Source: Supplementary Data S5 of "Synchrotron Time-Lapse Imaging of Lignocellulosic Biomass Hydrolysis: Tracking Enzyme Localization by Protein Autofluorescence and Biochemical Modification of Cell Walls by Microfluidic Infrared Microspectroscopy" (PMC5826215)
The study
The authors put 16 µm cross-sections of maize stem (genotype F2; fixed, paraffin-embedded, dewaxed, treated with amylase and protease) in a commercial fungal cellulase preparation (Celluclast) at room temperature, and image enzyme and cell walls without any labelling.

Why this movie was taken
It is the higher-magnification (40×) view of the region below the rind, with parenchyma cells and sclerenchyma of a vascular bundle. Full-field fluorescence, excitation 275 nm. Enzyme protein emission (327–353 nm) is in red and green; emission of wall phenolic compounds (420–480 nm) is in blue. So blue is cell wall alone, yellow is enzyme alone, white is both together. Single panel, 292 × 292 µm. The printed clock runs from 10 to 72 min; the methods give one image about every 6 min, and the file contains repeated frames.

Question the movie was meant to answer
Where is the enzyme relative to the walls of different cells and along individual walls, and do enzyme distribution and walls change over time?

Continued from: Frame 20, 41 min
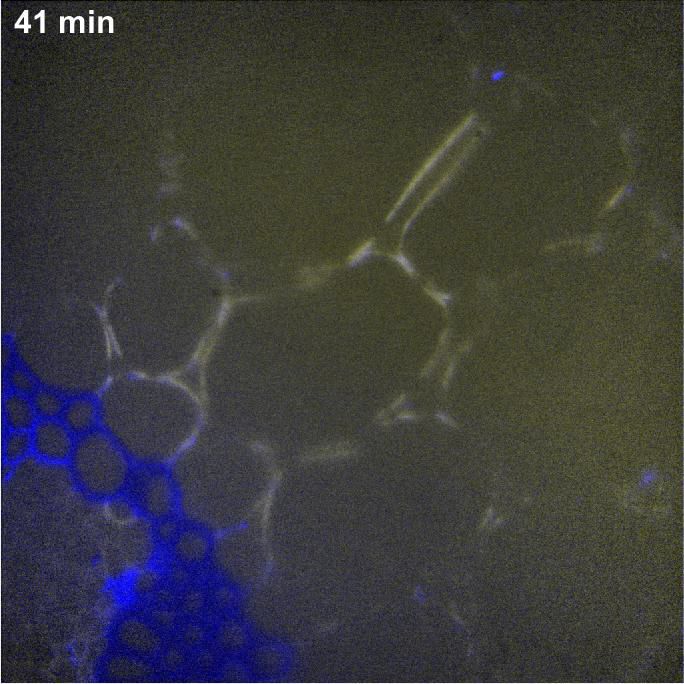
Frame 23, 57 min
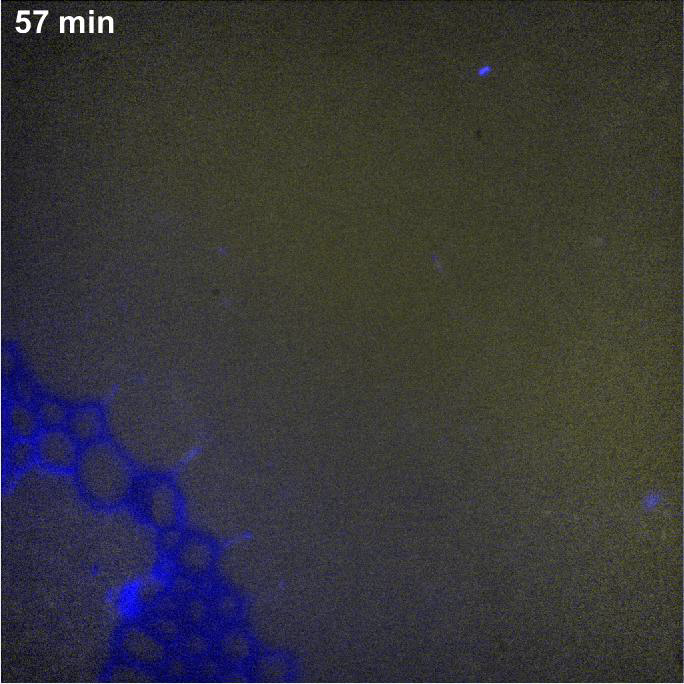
The cellulases now consume the last parenchyma walls, and the ring cell touching the sheath shows how. The gap already open in its outer wall at 41 min widens by 46 min and a second appears, yet the rest keeps its curve and position while fading along most of its length until 52 min. Attachment to the sheath probably holds it as enzyme thins it throughout, so drift explains little of this loss. The detached strand among the large cells instead swings round by 46 min and is gone by 52 min.

Enzyme and phenolic signals disappear together from the ring wall while the sclerenchyma remains bright. Bleaching alone is thus unlikely; wall phenolics probably leave with dissolving matrix, perhaps helped by xylanase side activities.

The lower stub has kept nearly the same length since 41 min, and both larger stubs are most phenolic toward their outer ends. That weakens my earlier idea of lignification simply declining away from the sheath: local phenolic-rich patches fit better, although wall tilt could alter their brightness.

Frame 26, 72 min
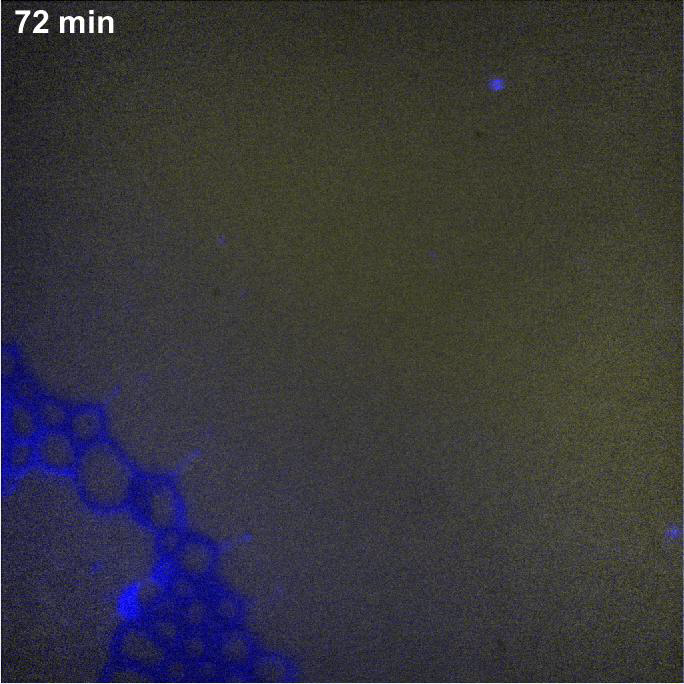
Hydrolysis slows to residual attack on the last sheath-anchored stubs, and this replay shows how the middle one goes. It keeps its length while becoming thinner and fainter, its brighter outer end losing about a third of its phenolic signal by 72 min. Enzyme is therefore probably wearing it down along its exposed faces rather than shortening it from the tip. The lower stub, also phenolic-rich at its outer end, keeps its length and its bright tip. My suggestion that local phenolic-rich patches protect the stubs is thus incomplete: the middle stub carried visible enzyme until about 52 min, the lower one none since 41 min, so access to its cellulose may matter more. Nearby sclerenchyma stays about equally sharp, making general defocus unlikely, though bending or bleaching could contribute.

On the sheath's inner face, the phenolic-bright clump loses its faint fringe but keeps its core, probably as loose residue dissolves or detaches, although focus could trim the edge. Sclerenchyma walls hold their shape with enzyme still in their lumens.

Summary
Celluclast enzymes diffuse through the dead maize section, bind accessible cellulose and dissolve the walls that cellulose holds together. At 10 min, enzyme fills the lumens and coats parenchyma walls, while the thick sclerenchyma walls show mainly phenolic signal. Wall-bound enzyme in the parenchyma rises by about a third to 20 min, then levels off. At 26 min the first corner wall breaks. By 31 min bound enzyme is falling, the thin-walled network inside the bundle, probably phloem, is almost gone, and the walls of cells flanking the bundle have disappeared. By 36 min walls break throughout the parenchyma, and by 41 min the network is in fragments. Most of the parenchyma ring beside the sheath lasts longest, gone by about 57 min. Bound enzyme vanishes with the walls, but the diffuse pool persists, even rising slightly during breakdown, so accessible substrate has probably run out. At 72 min, the sclerenchyma keeps its shape, dimmer than at 10 min, with a few stubs attached. Later returns to 10 min are replays.

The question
The movie answers this partly. It clearly shows that enzyme distribution depends on cell type and changes: concentrated on parenchyma walls but not visibly on sclerenchyma (10 to 26 min), then lost as parenchyma walls break (26 to 36 min) and disappear (by 57 min). Along single walls, enzyme is patchy at 10 min, with phenolic-dominated stretches near corners that mostly become enzyme-rich by 20–31 min. It does not show why sclerenchyma resists: strong phenolic emission or UV absorption could hide bound enzyme, and signal cannot separate productive from unproductive binding. Without an enzyme-free control or fixed focus, bleaching and tilt still limit readings of gradual dimming.

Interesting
First, walls load until about 20 min, break locally from 26 min, then lose about 90% of peak bound enzyme by 41 min. Parenchyma phenolics already drop by a quarter before 26 min, more than in the in-focus sheath, so hidden matrix loss probably precedes a mechanical threshold. I am fairly confident of the timing, less of the cause; measuring stiffness alongside released sugars during digestion would test it.

Second, many early breaks lie in single walls lining corner spaces, and paired walls part before they are consumed. Exposure on two faces and weak middle-layer adhesion could explain this. I am moderately confident, since tilt can mimic parting; confocal stacks, and purified cellulases with or without pectinase or xylanase, would separate the causes.

Third, phenolic signal alone does not predict survival: most phenolic-rich corners dissolve, while sheath-anchored stubs last to 72 min, and the stub without visible enzyme holds better than one that had bound it. A phenolic patch at an upper corner comes loose by 31 min yet wanders only about 10 µm to 72 min, so it may be a resistant remnant. In a lower-magnification companion movie, some parenchyma whose walls stay phenolic-dominated also survives, so wall composition may matter more than cell type. My confidence is low to moderate. Lignin and ferulate mapping before digestion, or mild alkali pretreatment, would test it.

